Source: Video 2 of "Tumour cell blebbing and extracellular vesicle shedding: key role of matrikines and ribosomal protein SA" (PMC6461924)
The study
The authors treat cultured human tumour cells with elastin degradation products (EDPs, soluble fragments of the extracellular matrix protein elastin), examine cell shape, surface and what the cells release, and look for the receptor and signalling involved.

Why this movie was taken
It is the EDP-treated condition, to be compared with an untreated control movie. The cells are live HT-1080 human fibrosarcoma cells stably expressing GFP-Hsp90 (green; the chaperone Hsp90 fused to GFP), grown on a dish and given 50 µg/mL EDPs in serum-free conditions or similar (serum for this movie is not stated). Spinning disk confocal Z-stacks (0.5 µm steps, 63x objective) are shown as one 3D view that looks like a rendered surface, so small details may depend on the rendering. Scale bar 20 µm. The printed clock runs from 0 to 4 min 59 s over 300 frames; the methods give about 22 s per stack for 20 min, so the clock may not be real time. The colour bar at lower right marks time only.

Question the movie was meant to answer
What do the shape and surface of EDP-treated cells do over time, and where is the GFP-Hsp90 signal?

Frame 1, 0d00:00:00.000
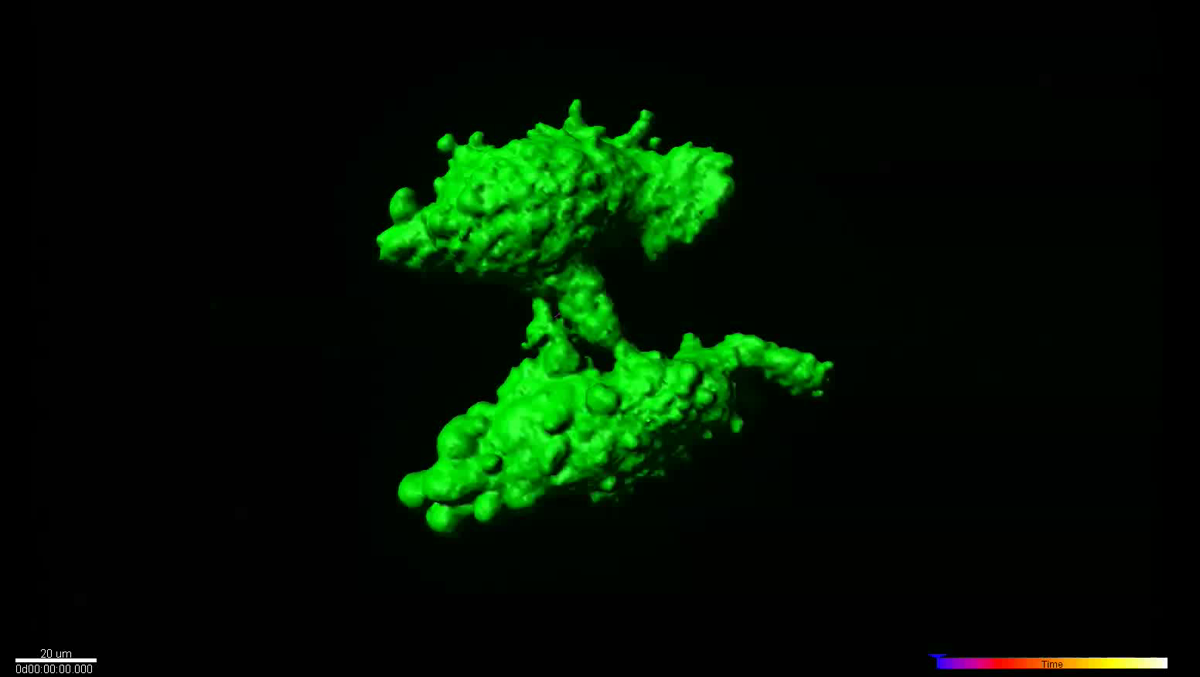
These are HT-1080 fibrosarcoma cells, mesenchymal tumour cells that normally spread and crawl on actin-rich protrusions. Beneath the plasma membrane, an actomyosin cortex holds the cell under tension. Where the membrane detaches from it or the cortex breaks, pressure drives cytosol outward into a rounded bleb; in other cells, actin and myosin then rebuild beneath the membrane and pull it back within a minute or two. Hsp90 is an abundant cytosolic chaperone, so GFP-Hsp90 fills the cell body and should flow into any bleb continuous with it. The experiment asks whether elastin fragments, acting through a cell-surface receptor, shift this balance and promote shedding of membrane-bound material.

Two main cell bodies, probably one cell each, are already blebbing while still extended. The lower one carries smooth, rounded bulges several micrometres across, clustered at one end, while its opposite end keeps a long process. The upper one is more finely knobbly, with short projections and one large bulge near its tapered end. Processes span the gap between them, though fusion or cytoplasmic continuity cannot be judged. GFP-Hsp90 extends into the bulges, which supports cytosol-filled blebs, but the rendered surface hides its internal distribution. One frame cannot separate cycling blebs from vesicles about to detach, nor show that EDPs caused them.

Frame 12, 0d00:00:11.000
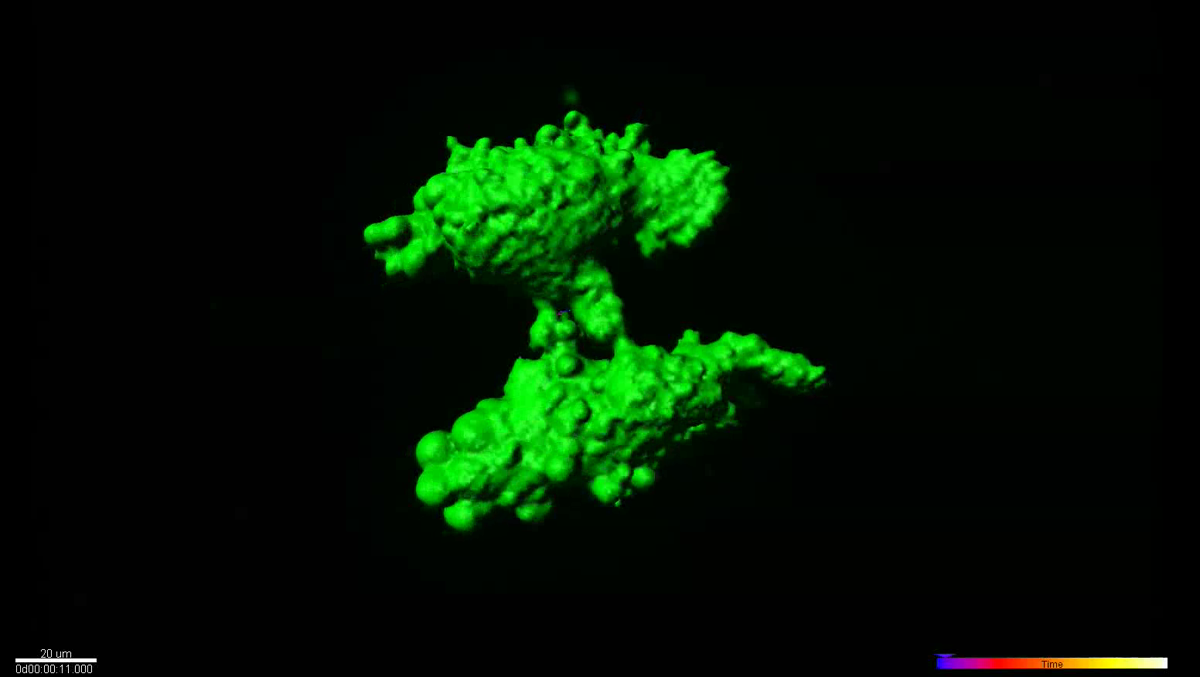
Both cells are cycling blebs: their cortex gives way at new sites while older bulges are drawn back in. At the blunt end of the lower cell, a new rounded bleb swells early beside its neighbours and then holds its size, as expected once pressure is relieved or cortex begins to rebuild. A bulge on that cell's upper face flattens back into the body, and late in the interval a fresh cluster emerges along its underside. Retraction suggests actomyosin is reassembling under the membrane, though neither actin nor myosin is labelled.

The upper cell's tapered tip extends a finger, then forks into two blunt lobes as the large bulge beside it subsides. Some thin projections along its far edge give way to round knobs. GFP-Hsp90 enters the new bulges, consistent with cytosolic inflow. The main processes stay extended, so neither cell is collapsing, although the lower cell's long process already draws in by about 2 µm. A faint spot beyond the upper cell may be released material, but no pinching-off is visible.

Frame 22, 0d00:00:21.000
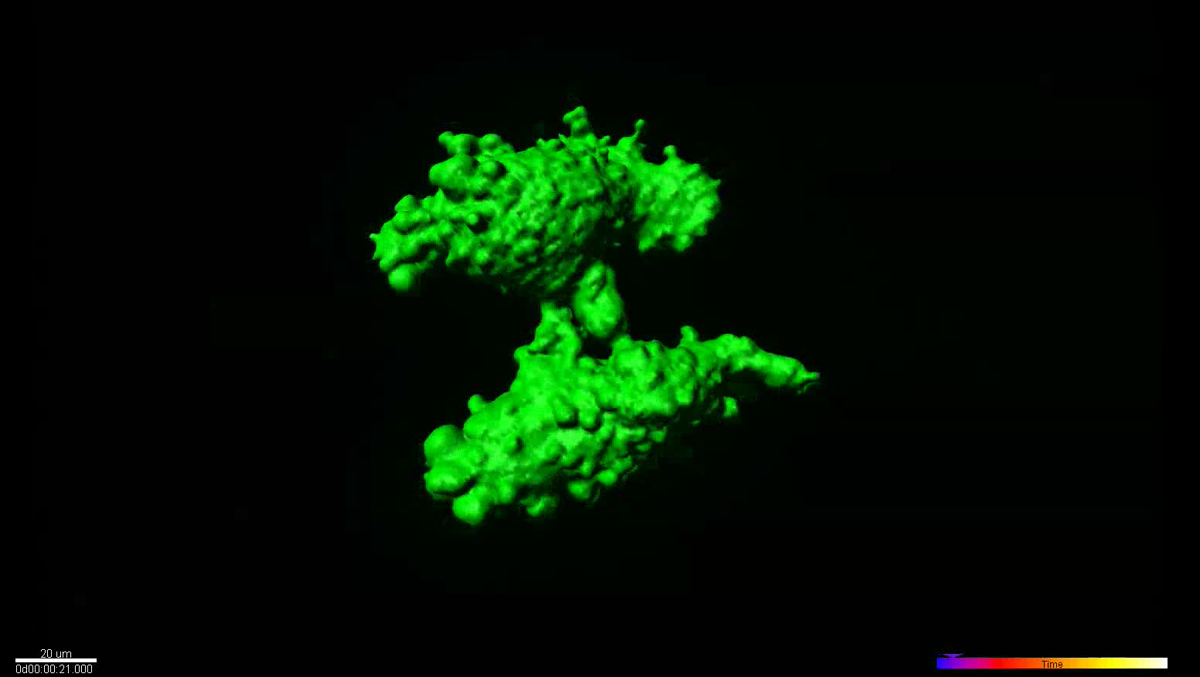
The cells keep turning blebs over, and the balance at the lower cell's blunt end now tips towards retraction. Its large bulges hold through most of the interval, then shrink and lose their smooth, round outline late, as expected if a contractile cortex has rebuilt beneath the membrane. The underside cluster is also partly drawn in, and knobs at the base of one bridging process merge into a smoother wedge. The real pace is uncertain: this interval is 10 s by the printed clock, about 40 s if the whole movie spans 20 min, but nearly 4 min if each frame is a separate 22 s stack. Bleb lifetimes here therefore cannot yet be matched to the minute or so seen in other cells.

The upper cell opens a new site on its shoulder: one round bleb appears early, a second swells beside it, and both become lumpy by the end. Its forked tip draws together before a fresh bleb emerges there. The faint spot noted earlier now joins a knobbed stalk, so it was probably part of a projection only partly rendered, not shed material. No release is clear, and GFP-Hsp90 still fills the resolved blebs.

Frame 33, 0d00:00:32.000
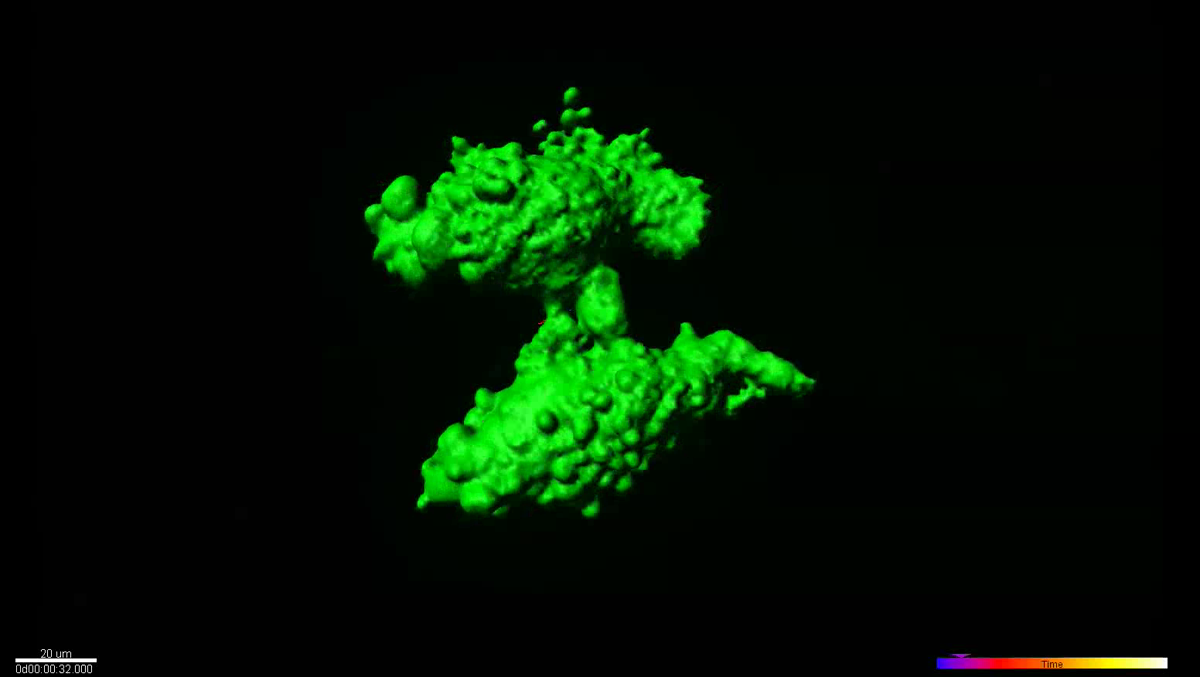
The upper cell shifts its large-scale blebbing to its tapered end, while its earlier shoulder blebs are drawn in. A round bleb nearly 10 µm long swells quickly from the tip and then holds, and another bulges from the face beside it. The older tip bleb briefly enlarges before becoming small and knobbly. Another bleb opens on the upper face late on. This fast growth, then plateau, fits pressure-driven inflow through local cortical weak points, and GFP-Hsp90 fills the new blebs.

The lower cell's blunt end keeps retracting, leaving a small pointed tip, probably where adhesion or a retraction fibre resists the pull. Many small knobs develop along its underside, and a round bleb rises on its upper face.

Several GFP-Hsp90-containing bodies now appear separate beyond the upper cell's far edge, where the knobbed stalk stood. They could be released vesicles or beads on a stalk too thin to render. A similar isolated knob beneath the lower cell disappears by the end, so its fate is unclear.

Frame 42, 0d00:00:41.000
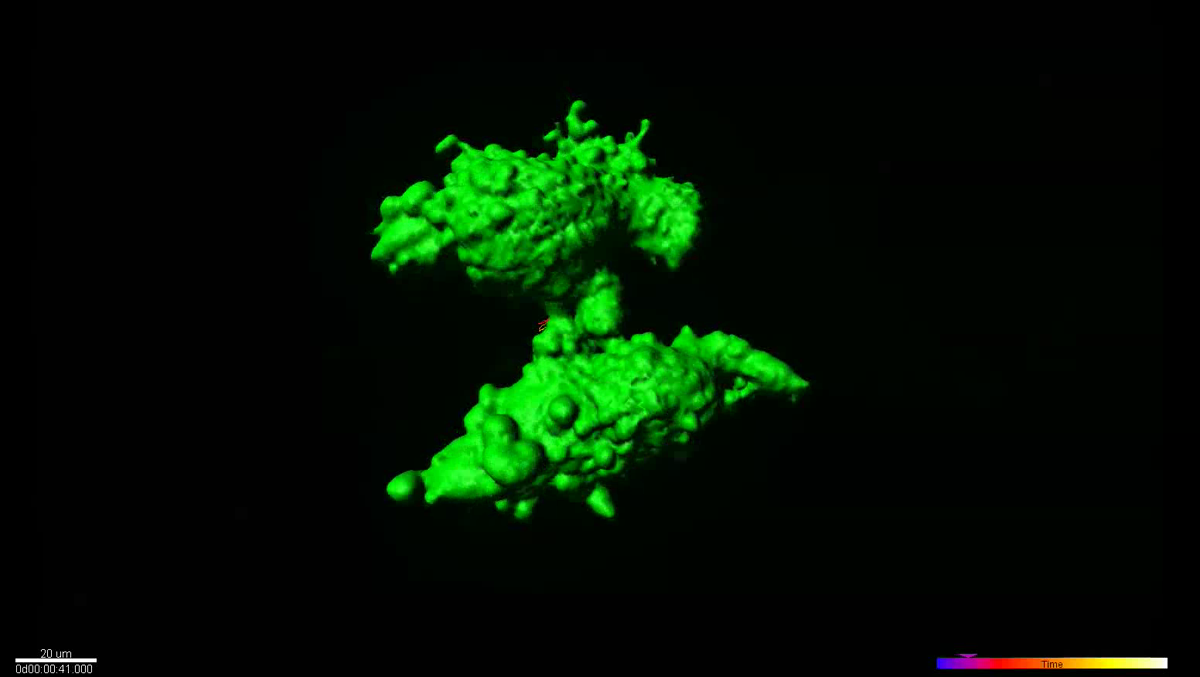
The lower cell's blunt end switches from retraction back to explosive blebbing. After a quiet first half, a two-lobed bleb about 15 µm long erupts on its face near the tip and then holds nearly the same size. That fits rapid inflow through a large breach in membrane-cortex attachment, or two adjoining breaches, and GFP-Hsp90 fills both lobes. The small knobs over the rest of the cell flatten at about the same time, perhaps because this outflow relieves pressure elsewhere or because cortex has rebuilt beneath them. At the very end, a round body about 8 µm across appears at the pointed tip. Its sudden growth there suggests a bleb on a narrow neck, but detachment cannot be excluded.

Both cells are also drawing in steadily: the lower cell's long process and the upper cell's broad flap each lose about 2 µm here and nearly 8 µm since the start, probably through actomyosin contraction that helps to build the pressure.

The upper cell draws in and roughens its tapered-end blebs while extending thin, knob-tipped projections from its far edge. The separate bodies there now form a continuous stalk, favouring beads on a thin projection over shed vesicles. A body beneath the lower cell also reappears and persists, without a visible link.

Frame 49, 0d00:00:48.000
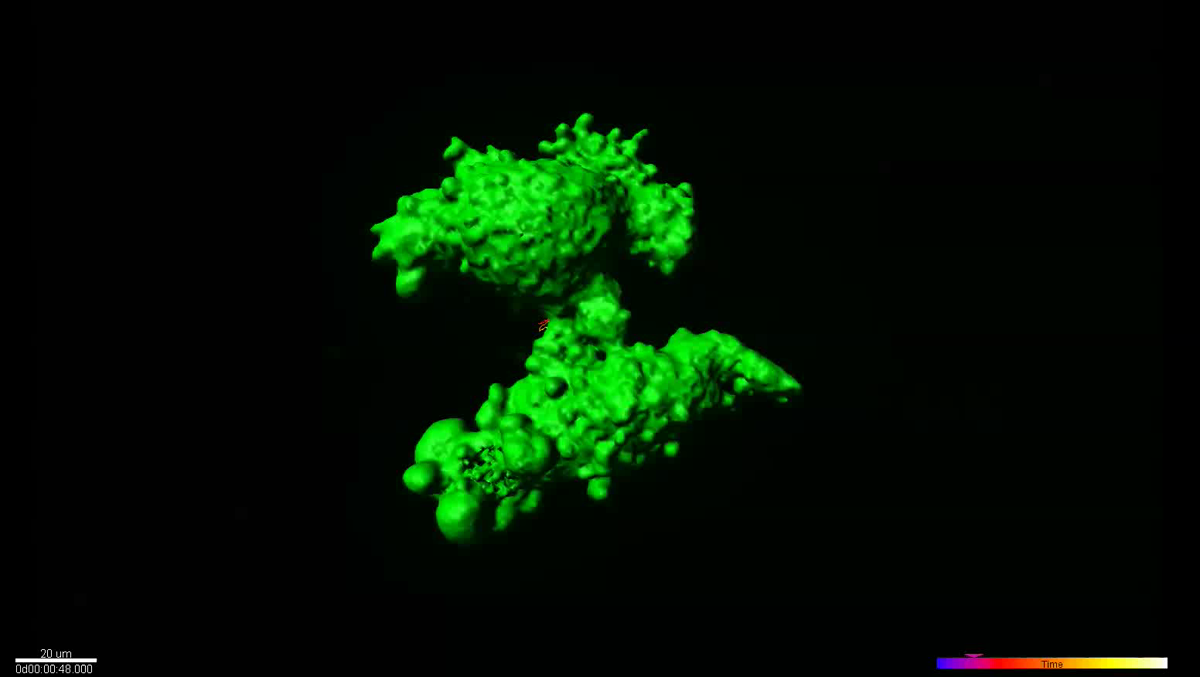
The lower cell concentrates pressure-driven blebbing at its blunt end, opening new sites while the older two-lobed bleb beside them is drawn in. A rounded bleb about 10 µm long appears abruptly beneath the tip and persists; midway, a broader one erupts on the opposite side and holds. Cortical weakening probably affects much of this end. The upper-face bleb shrinks to a small knob, and by the end the cell body roughens.

Between the blebs, the surface becomes pitted, and the pits spread steadily. GFP-Hsp90 there may have fallen below the rendering threshold as cytosol moved into the blebs, or an organelle may exclude it; the bright blebs nearby argue against general leakage, and these are not necessarily membrane holes.

The body at the tip moves inward with the shortening tip, favouring a tethered bleb over a shed vesicle. The one beneath the cell shrinks and draws closer, perhaps also still attached. The upper cell shortens its far-edge projections, then sprouts a bleb under its tapered end. No release is clear.

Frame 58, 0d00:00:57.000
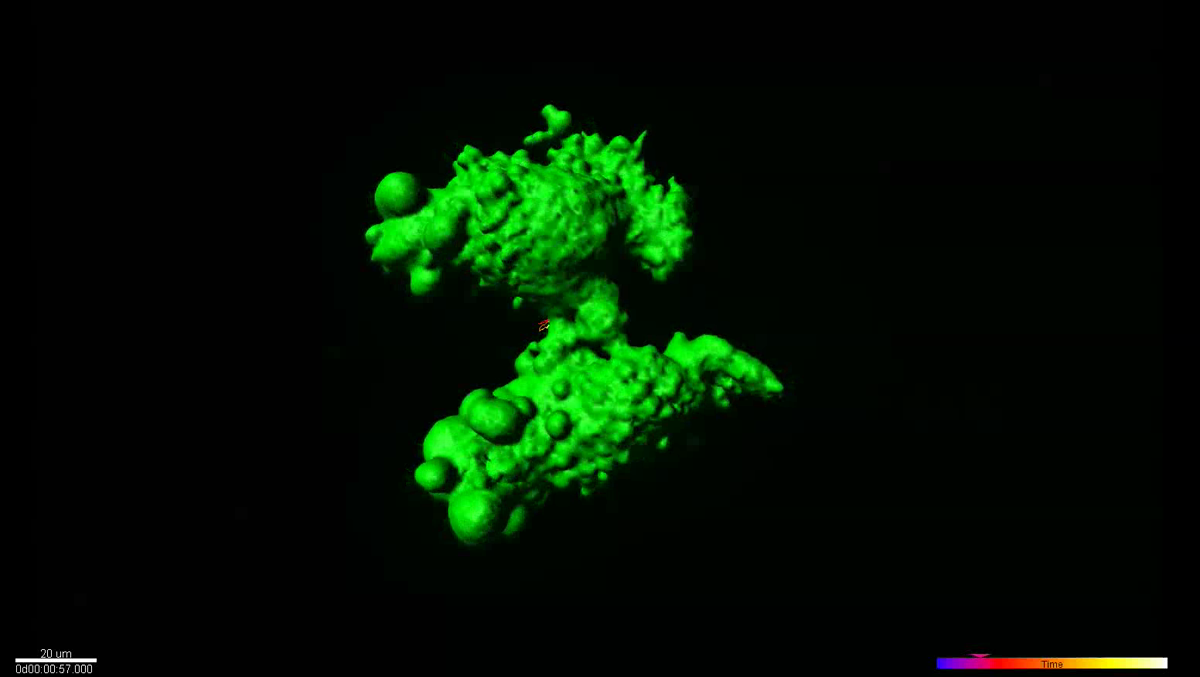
The lower cell seems to be raising pressure by contracting while both cells still release it through blebs. The lower cell shortens from both ends: its long process draws in by roughly 4 µm, and its blunt tip shifts inward by about 3 µm with its blebs attached. Actomyosin tension is probably driving this; the upper cell's broad flap, which had been shrinking too, moves less than 1 µm. The older two-lobed bleb sinks into the body, then a large bleb suddenly erupts beside it, while the blebs at the tip persist with little sign of retraction. A smaller bleb also opens on the upper face.

The pitted area closes almost completely, so the pits were reversible; GFP-Hsp90-containing cytosol probably refilled this zone as the neighbouring bleb emptied, which weakens the idea of lasting membrane holes.

The upper cell's tapered end pushes out a near-spherical bleb about 12 µm wide almost at once, which then holds its size; a broader bulge follows behind it. Beyond the far edge, a GFP-Hsp90-containing body appears and becomes branched, ending without a visible link to the cell. It could be a released fragment, but an unresolved stalk remains possible.

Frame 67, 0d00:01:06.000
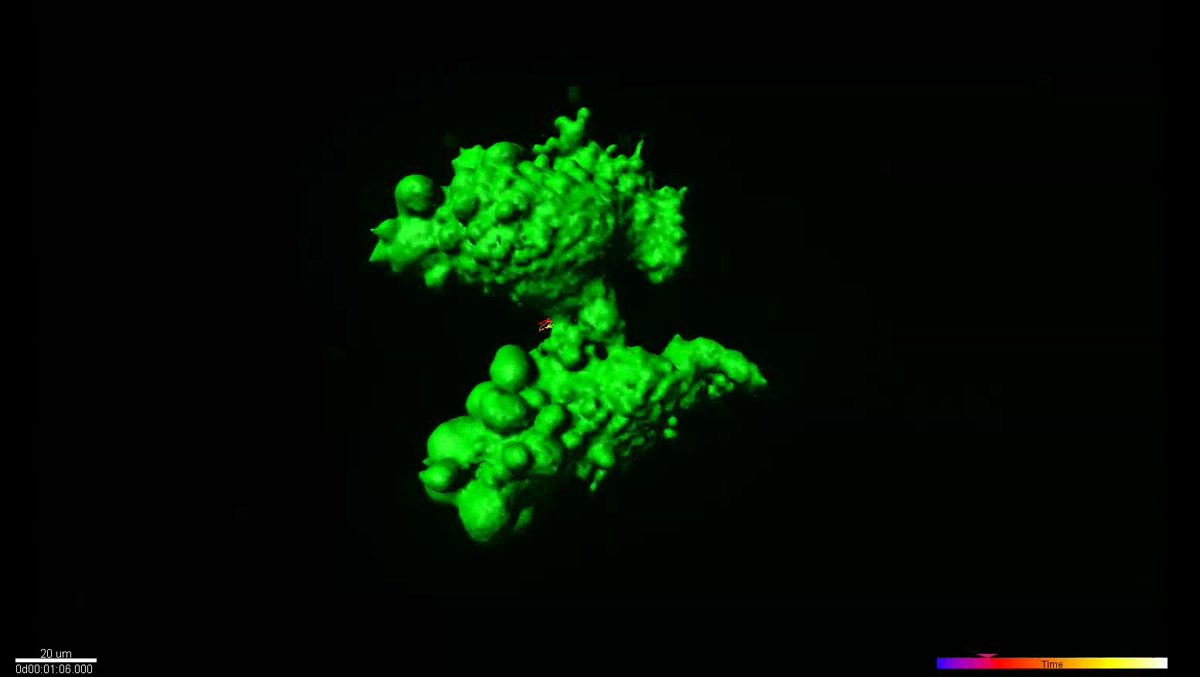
The lower cell keeps spreading its blebbing from the blunt end along its flank, as if cortical weakness propagates between neighbouring sites. An ovoid bleb roughly 10 µm across erupts beside the existing large one early on, then holds its size while smaller blebs fill the adjoining face. The older blebs at the tip become pointed or lumpy, so retraction has begun there, probably by rebuilt actomyosin. The pits between blebs reopen briefly, then largely close, again arguing against lasting membrane damage. The long process shortens by about another 4 µm, consistent with continued contraction.

The upper cell slowly draws in its spherical bleb, from about 12 to 10 µm, while the tapered tip beneath it sharpens into spikes. Its shoulder meanwhile raises a broad bleb, and many small knobs swell across its face.

The branched body beyond the far edge now joins the cell through a knobbed stalk, so my suggestion of a released fragment is weakened. A faint spot beyond that stalk appears at the end, with unknown origin.

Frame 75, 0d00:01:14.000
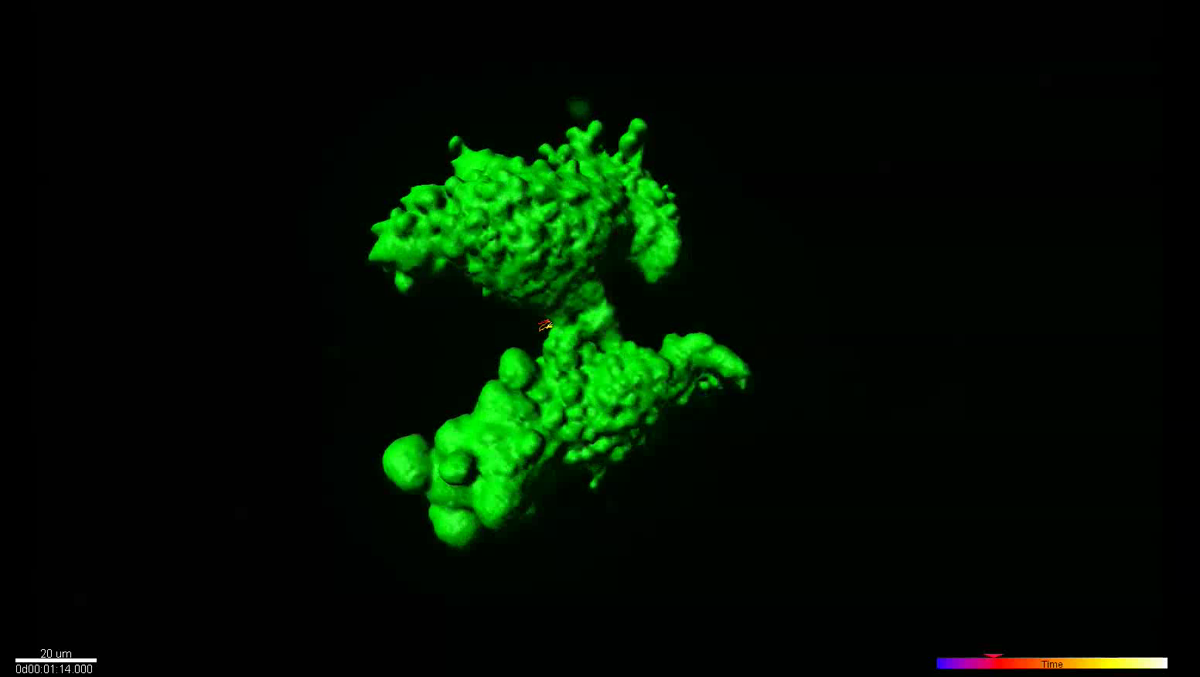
The lower cell keeps its blunt end as the main outlet for pressure. Early on it inflates a new bleb at the lower edge of the tip, then a near-spherical one about 12 µm across erupts beyond the tip and holds its size. A narrow dark gap separates this sphere from the body, but its sudden filling with GFP-Hsp90 favours cytosolic inflow through a hidden neck over a shed vesicle. The older flank blebs flatten and merge into a broad, smooth mass, and the knobs behind them swell, then shrink, probably as cortex rebuilds. The long process shortens by another 4 µm or so, mostly early, again consistent with contraction.

The upper cell steadily draws its spherical bleb down to a small knob and flattens its shoulder bleb, a retraction much slower than bleb growth. Its far edge extends knob-tipped stalks, and a small bleb emerges beneath the tapered end.

The faint body beyond the stalks persists and enlarges without a visible link, so it could be released material or an unresolved projection tip.

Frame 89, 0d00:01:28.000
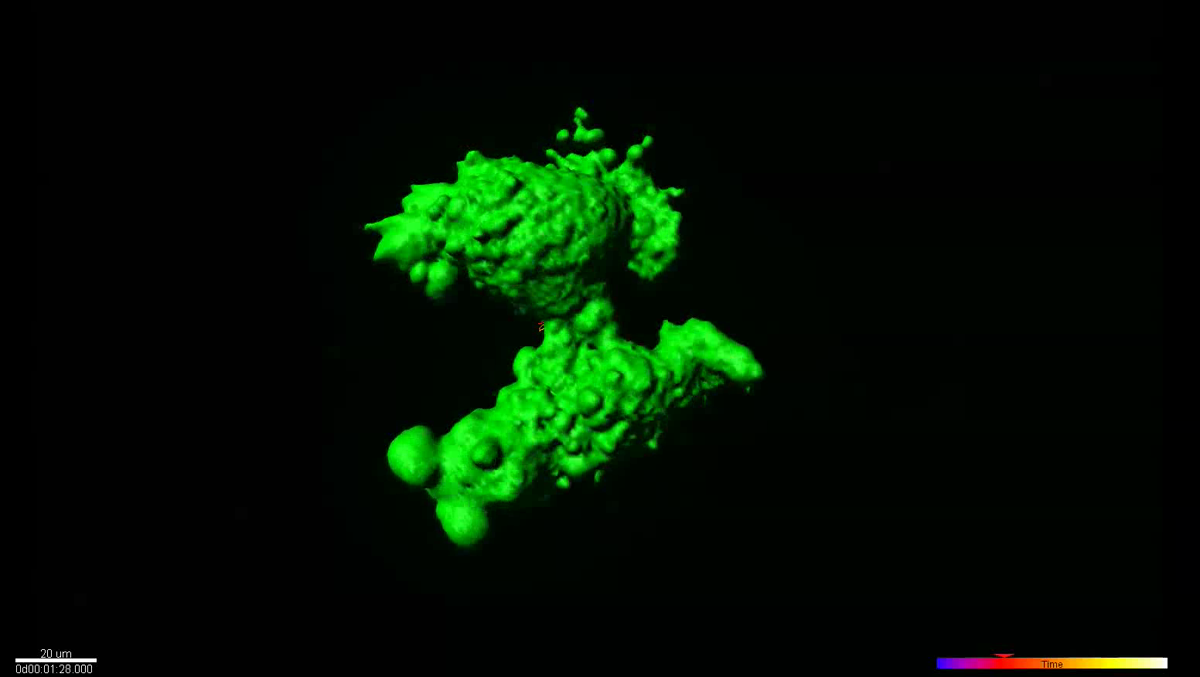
The lower cell is drawing in its older blunt-end blebs and may be redistributing the cytosol, because its long process stops shortening, thickens, smooths and lengthens by about 3 µm. The round flank bleb and broad mass beside it shrink steadily, as expected if cortex has reassembled there, while the mid-body knobs merge into coarser bulges late on. The two large blebs at the tip, each about 12 µm across, hold their size and move slightly inward with the body. The gap behind the sphere narrows, which favours tethering over release, though overlap in the view could mimic this. Their persistence suggests slow cortical rebuilding or a narrow neck limiting return flow.

The upper cell flattens many small knobs and sharpens its tapered tip into spikes, then abruptly swells a bleb cluster beneath it. Beyond its far edge, the faint body gives way to brighter GFP-Hsp90-containing bodies that join into a branched structure. This resembles the earlier beaded stalk, but no link to the cell is clear, so release remains unproven.

